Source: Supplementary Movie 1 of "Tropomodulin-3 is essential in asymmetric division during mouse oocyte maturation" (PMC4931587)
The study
The authors study Tmod3, a protein that caps the pointed ends of actin filaments, in maturing mouse (ICR) oocytes. They knock it down with injected double-stranded RNA or overexpress it, and examine actin and meiotic division.

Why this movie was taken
It belongs to a pair of FRAP (fluorescence recovery after photobleaching) recordings of the cortical actin region, one negative control and one Tmod3 knockdown. From the file order this should be the negative control, but no label in the frames confirms it. The oocyte, at metaphase I, expresses UtrCH-mCherry, a probe for actin filaments. Left: differential interference contrast; middle: UtrCH-mCherry in grey; right: apparently the overlay, with the probe in red. The drawn ellipse probably marks the bleached region. Confocal, 63x oil objective, 4x zoom: 2 pre-bleach scans, a 5.508 s full-power bleach, then scans every 0.97 s. The printed clock reaches 45.59 s; the first frame has no clock. No scale bar.

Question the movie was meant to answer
How does the fluorescence of the actin probe in the bleached cortical region behave over time after bleaching?

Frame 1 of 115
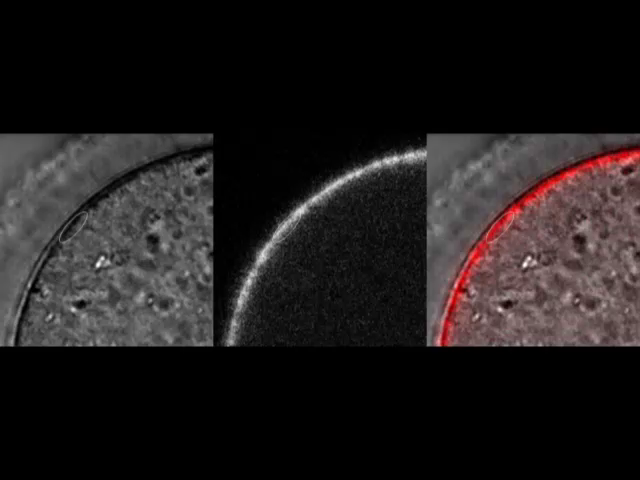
The oocyte's cortex, the actin layer beneath its plasma membrane, stands out as an unbroken bright rim because UtrCH-mCherry binds filamentous actin and concentrates where filaments are dense. The dim cytoplasm holds unbound probe and probably some of the sparse actin mesh known from other mouse oocyte work, which is not resolved here. Transmitted light shows granular cytoplasm with scattered organelles or inclusions, and outside the cell the paler material is probably zona pellucida. The metaphase I spindle is not identifiable in this part of the cell.

In cells generally, cortical filaments add subunits at barbed ends and lose them mainly at pointed ends, and this turnover lets the cortex stiffen, relax and support asymmetric division. Tmod3 caps pointed ends, so it should slow that loss and stabilise filaments. Bleaching will darken the probe in the ellipse without necessarily removing actin, and recovery will then report arrival of unbleached probe. That arrival can come from UtrCH unbinding and rebinding as well as from filament turnover or movement, so it is not a pure measure of actin exchange.

For now the cortex appears unbleached: probe signal runs through the ellipse about as strongly as in the neighbouring rim, consistent with a pre-bleach scan.

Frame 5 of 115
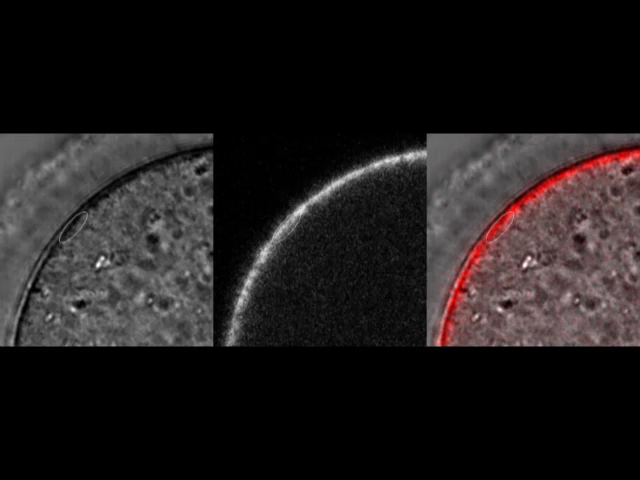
The cortex holds steady over this interval, with no sign yet of bleaching. UtrCH-mCherry still forms a continuous rim through the ellipse, and any difference there is no larger than the grain that changes along the whole cortex and in the cytoplasm. This still looks like the pre-bleach baseline.

The membrane outline and the larger inclusions also stay in place, so the oocyte is neither drifting nor visibly contracting, and a later loss of signal in the ellipse could be assigned more safely to bleaching than to movement of the cortex.

A constant rim does not mean static filaments. Assembly and disassembly, and probe binding and unbinding, can continue while balancing each other, leaving the total signal unchanged. That hidden exchange is why bleaching is needed: it marks the probe molecules in one patch so that their replacement can be followed.

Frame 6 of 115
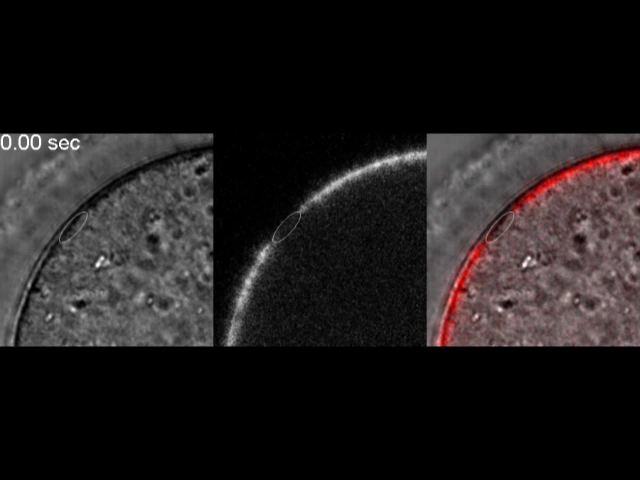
The cortex has now been bleached: UtrCH-mCherry in the ellipse falls to about 15% of its pre-bleach brightness, roughly the level of the cytoplasm, and the clock starts at 0.00 s. The actin itself is probably still there. In transmitted light the membrane runs smoothly past the patch, without a bleb or dent, and nearby inclusions hold their places, which argues against gross damage but cannot show that every filament survived.

The loss is not confined to the ellipse. Along the cortex it grades off, leaving the rim about 25 to 35% dimmer a quarter of an ellipse length beyond each end, probably from stray bleaching light or some exchange during the pulse. The cytoplasm beneath the patch has also lost roughly 40% of its signal to a depth of about one ellipse width, and less farther in, a dark halo only partly explained by losing the glow of the bright rim above it. Fluorescent probe from deeper cytoplasm has therefore not yet refilled this zone. Such a lag would be expected if some subcortical probe sits on sparse filaments, or if bleached probe is still leaving the cortex. Unbleached probe farther in and in the flanking cortex can now supply recovery.

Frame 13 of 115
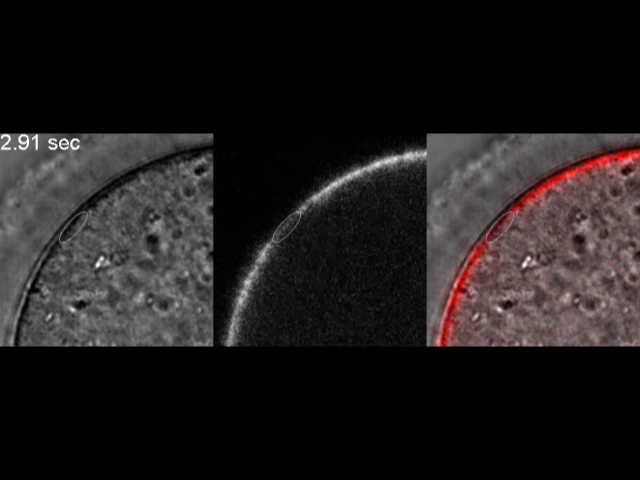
The bleached cortex has begun to regain labelled probe, and this is its fastest phase. UtrCH-mCherry inside the ellipse climbs from about 15% of its pre-bleach level to about 36% by 2.91 s, with the largest step already present at 0.97 s. The patch now stands clearly above the cytoplasm but far below the flanking rim. Its middle gains as much as its two ends, while the partly dimmed cortex just outside has hardly changed.

An even rise across the patch favours unbleached probe arriving from the cytoplasm and binding locally, with sideways spread from the flanks a smaller contributor at most. Signal returning along the cortical line supports filaments having survived, or having regrown quickly. In purified-filament assays, utrophin's actin-binding domain stays bound for about a second on average, with short and long events (PMC7688639), so UtrCH unbinding and rebinding could account for this early phase without any filament turnover. Renewal of filaments could add to it. The membrane and inclusions stay put, arguing against cortex simply sliding in.

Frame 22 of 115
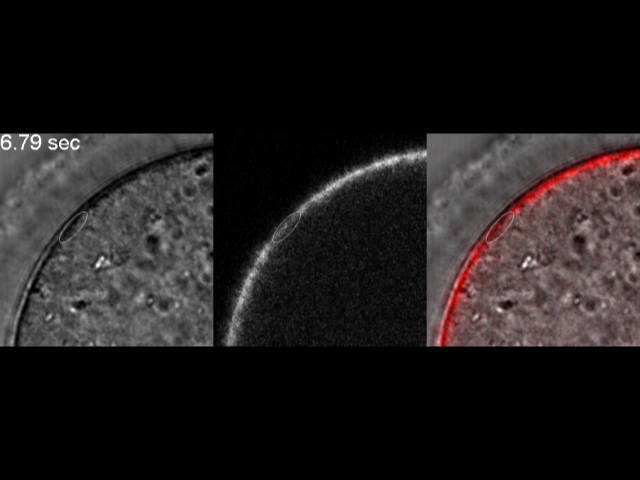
The bleached cortex keeps regaining labelled probe, steadily but more slowly than at first. UtrCH-mCherry in the ellipse rises scan by scan from about 36% to about 51% of its pre-bleach level by 6.79 s. It now forms a recognisable band along the cortical line, well above the cytoplasm and about half as bright as the distant rim.

Several steps could set this pace. Binding sites still occupied by bleached probe must first be vacated, by UtrCH letting go or by filaments disassembling and being replaced; the signal cannot separate these. Supply may matter too. A free protein of this size should cross such a patch within about a second, yet the cytoplasm just beneath is still about a quarter dimmer than the same layer elsewhere, so probe that repeatedly binds and unbinds, there or in the cortex, may reach the patch more slowly than free diffusion would suggest.

The band rises along the patch's length rather than as two fronts closing from the ends, which again favours local exchange, with some contribution from the flanks. The membrane and inclusions remain in place, so bulk cortical flow is still unlikely.

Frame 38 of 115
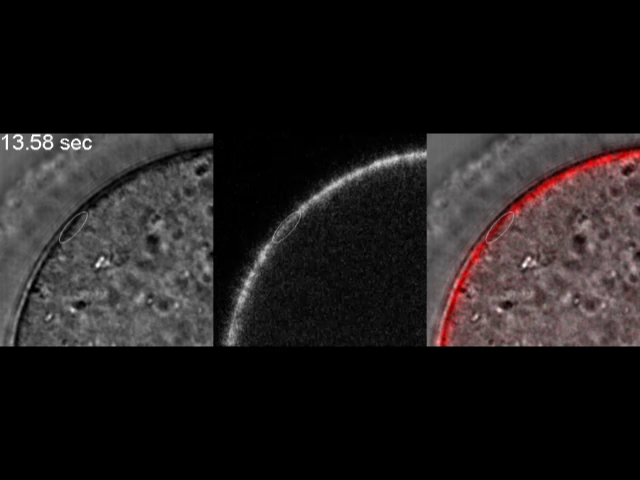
The bleached cortex keeps exchanging dark probe for fluorescent probe. By 13.58 s UtrCH-mCherry joins the two flanks in a nearly continuous rim through the ellipse, at about 60% of its pre-bleach level relative to the distant cortex. The gain, about a tenth of the original signal, is spread across the interval rather than made in one step.

Recovery still incomplete after more than 13 s shows that part of the bound probe is replaced slowly. In purified-filament assays utrophin's actin-binding domain lets go after about a second on average, though a minority of events last much longer (PMC7688639). Simple unbinding therefore struggles to explain the delay unless probe rebinds repeatedly or is held more tightly in the oocyte. The cytoplasm beneath the patch is also still dimmer than elsewhere, so slow local supply may contribute, as may long-lived filaments. If this is the control oocyte, Tmod3 capping pointed ends would probably favour such filaments, but this movie alone cannot test that. Whether the remaining deficit is slow or truly immobile is still open.

The returning signal follows the original cortical line beneath the membrane, so binding sites are present there, on surviving or replaced filaments. The distant rim has faded by only about 5% since before the bleach, so repeated scanning hides only a little of the recovery.

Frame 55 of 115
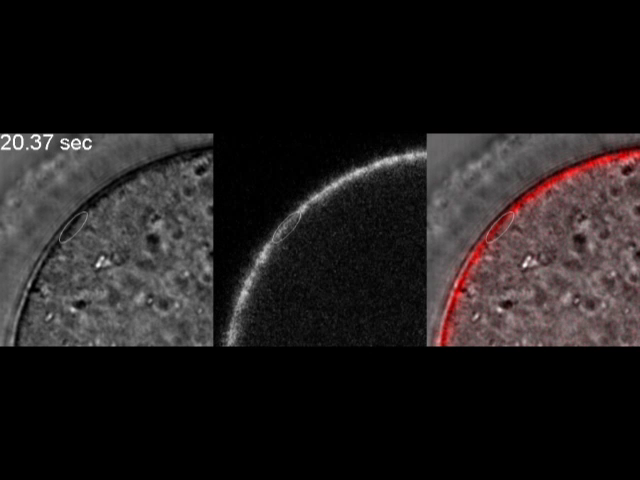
The bleached cortex is still exchanging probe, but the net gain is now small. Between 13.58 and 20.37 s, UtrCH-mCherry in the ellipse brightens slightly at most, with single scans differing about as much as the overall trend, and the patch stays clearly dimmer than the distant rim. The cortex just beyond the ellipse's ends also remains somewhat dim, so the deficit grades into the flanks, as expected if stray light bleached them or they are giving up fluorescent probe to the patch.

Slowing is expected of any exchange process: as bleached probe leaves, fewer dark molecules remain to be replaced. It could also mean that fast-releasing UtrCH has largely swapped, leaving probe on longer-lived filaments or in tighter binding. A slow approach to full recovery and a true plateau still look alike here. The membrane and inclusions hold their places, so neither contraction nor drift explains the remaining deficit.

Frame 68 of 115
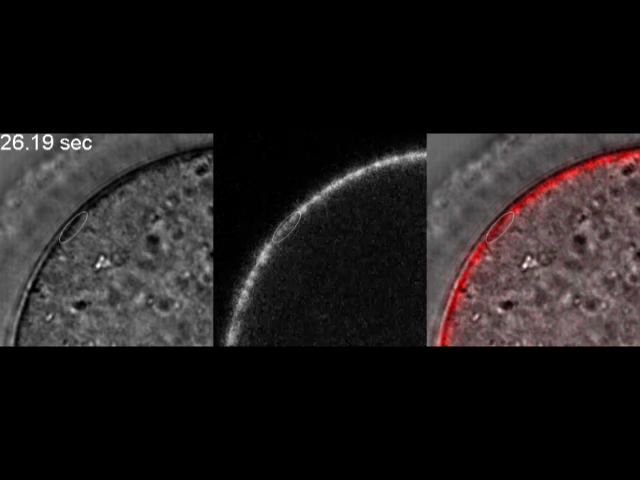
The bleached cortex now regains probe so slowly that no rise is secure within this interval alone, from 20.37 to 26.19 s. Averaged over the interval, however, UtrCH-mCherry in the ellipse stands at about 68% of its pre-bleach level relative to the distant rim, against about 64% over the preceding interval. It traces a grainy band that is still dimmer than the cortex farther along. Exchange therefore continues, hidden from scan to scan by flicker.

This points to a slowly exchanging pool rather than a completely stopped one. The distant rim has lost about a tenth of its signal to repeated scanning and perhaps to sharing out of bleached probe, so plenty of fluorescent probe remains. More likely, some binding sites are still held by bleached UtrCH, on long-lived filaments or through slow unbinding and rebinding. A local loss of filaments during the bleach could account for part of the deficit, because fewer sites could then refill. The membrane and inclusions remain in place, so cortical flow is still not carrying bright cortex into the patch.

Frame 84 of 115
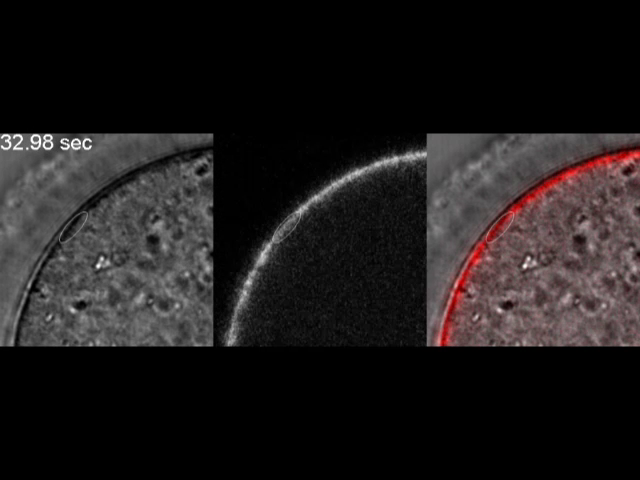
The bleached cortex creeps upward between 26.19 and 32.98 s. Scan-to-scan flicker hides each step, but UtrCH-mCherry in the ellipse averages about 71% of its pre-bleach level relative to the distant rim, and the trend since about 13 s is a slow, steady gain of roughly half a percent of the original signal per second. A very slow phase, lasting tens of seconds or more, therefore fits better than a true plateau. The patch remains a grainy band, dimmer than the rim farther along.

The deficit stays in place: it neither slides along the membrane nor widens, and the dimmed cortex beyond its ends has nearly refilled. Bleached probe that remains is therefore probably held on filaments that keep their position, as expected of a crosslinked, membrane-attached network. Sites emptied by filament loss during the bleach would also stay put, and a gradual rebuilding of filaments there could give the same slow rise. Stable capped filaments would fit the first explanation, but tight UtrCH binding or repeated rebinding would too, and Tmod3's part can only be judged against the knockdown recording.

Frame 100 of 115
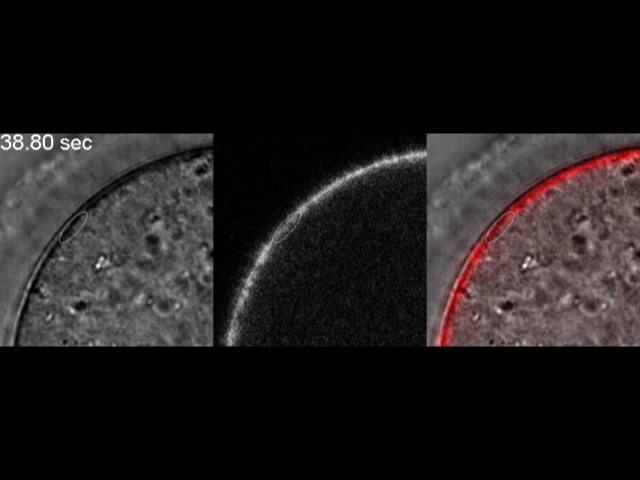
The bleached cortex shows no secure net recovery within the interval from 32.98 to 38.80 s, although its average, about 73% of the pre-bleach level relative to the distant rim, still lies slightly above the preceding one. UtrCH-mCherry marks a continuous band through the ellipse that flickers between scans. Most of the return, about four fifths of the gain so far, came in the first 15 to 20 s. The course is poorly described by a single rate, so the probe behaves as at least two populations: one that exchanges within seconds, and a remainder that is replaced over tens of seconds or not at all.

That division describes probe exchange, not directly how much actin is dynamic. Some filaments could renew while others persist, UtrCH could bind in weaker and tighter ways, as purified utrophin domains do (PMC7688639), or slow supply from the depleted cytoplasm beneath could stretch the curve. Lost binding sites also remain possible. The rim elsewhere has faded by about 12% under repeated scanning, enough to hide part of the slow rise by eye; the patch's deficit relative to that rim is real all the same. The membrane and larger inclusions hold position.

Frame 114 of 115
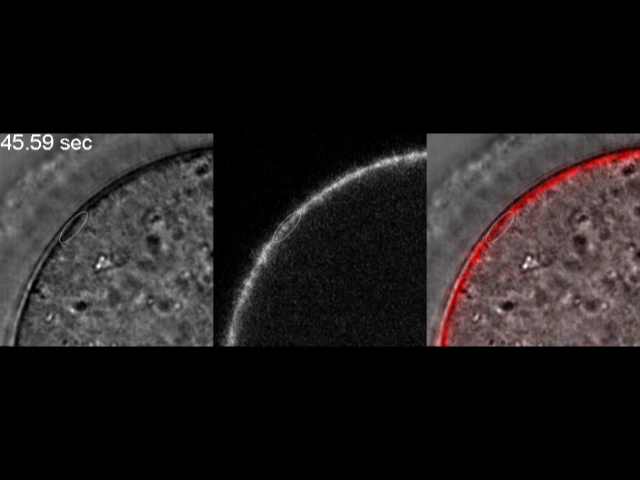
The bleached cortex ends the recording only partly refilled, and still filling. From 38.80 to 45.59 s the rise in UtrCH-mCherry is no larger than the flicker between scans, but over the whole stretch since 20 s the patch has gained about a tenth of its original signal relative to the distant rim, and it brightened even while that rim faded. It ends at about 76% of its pre-bleach level, a continuous, grainy band along the original cortical line. The cortex just beyond the ellipse has by now recovered almost fully. The membrane and inclusions have scarcely shifted, so the cortex stayed in place while its probe exchanged.

Over the whole recording, the patch answers the bleach with a fast phase, half of the total gain arriving in about 5 s, and then a slow one that has not levelled off. Some probe is replaced within seconds; the rest is probably held on long-lived filaments or by slow unbinding and rebinding, unless the bleach destroyed some binding sites.

If this is the control, a persistent pool fits filaments stabilised by Tmod3 caps but does not demonstrate them. Faster or fuller recovery in the knockdown would support that role, provided UtrCH's own binding kinetics were unchanged.

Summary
The oocyte's cortex is a dense actin layer beneath the plasma membrane, and UtrCH-mCherry marks it by binding filaments. Filaments can renew while the probe itself binds and unbinds, so a steady rim can hide constant exchange. Before the bleach, the rim ran unbroken through the ellipse. At 0.00 s the patch had fallen to about 15% of that level, close to the cytoplasm, while the membrane stayed smooth; the flanking cortex and the cytoplasm beneath were dimmed too. Relative to the distant rim, the patch regained about 36% of its pre-bleach level by 2.91 s, evenly along its length, then 51% by 6.79 s and 61% by 13.58 s. The rise then slowed to a creep but did not stop: from about 20 s to 45.59 s the patch went from roughly 66% to 76%, visible only when many scans are averaged. The membrane and inclusions held position throughout, so bulk flow of bright cortex is an unlikely source. Unbleached probe probably replaced bleached probe locally, with some supply from the flanks, while other binding sites exchanged slowly or were lost.

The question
The bleached cortex regains UtrCH-mCherry quickly at first, then ever more slowly, and remains dimmer than the distant rim at the end. Frame 1 gives the baseline, frame 6 the bleach, frames 13 to 38 most of the return, and frames 55 to 114 the slow phase. Corrected for background and for the roughly 13% fading of the distant rim, half of the gain arrives in about 5 s and about 70% of the lost signal is back by 45 s. Because the slow rise had not ended, this is a lower limit on the exchangeable pool; the values also assume that displayed brightness is proportional to probe. The movie cannot separate actin turnover from probe unbinding. The companion recording, which the file order makes the Tmod3 knockdown, recovers faster and further: about 66% of its pre-bleach level by 6.79 s and 88% at a plateau from about 26 s. That is the direction expected if Tmod3 stabilises filaments, but it is one oocyte against one, the companion's rim is also brighter, and the labels come from file order.

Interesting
First, probe returned along the patch's length rather than as two fronts closing from the ends. This suggests exchange with the cytoplasm; I am moderately confident. Bleaching patches of different lengths and comparing recovery profiles would test it, because lateral spread should slow in longer patches.

Second, a deficit persisted in place to the end while slowly shrinking. It could mean long-lived filaments, tightly bound or rebinding probe, or sites destroyed by the bleach. Purified utrophin domains leave filaments after about a second on average, though with a longer-lived minority (PMC7688639), so simple unbinding alone looks too fast. I am confident of the deficit, not its cause. Longer recordings, a second bleach of the same patch, labelled actin instead of UtrCH, and jasplakinolide to stabilise filaments would help to separate these.

Third, the pulse also dimmed the cortex beyond the ellipse by about a quarter to a third, and the cytoplasm beneath by about 40%. The flanking cortex recovered almost fully by the end, but the layer just beneath the patch was still depleted tens of seconds later. Stray bleaching light is likeliest for the flanks; slow refilling beneath could reflect probe on subcortical filaments, or lost glow from the still-dim rim, with low confidence. Bleaching a fixed oocyte, where exchange should be minimal, would show the true bleach profile, and photoactivated actin would reveal any lateral spread.

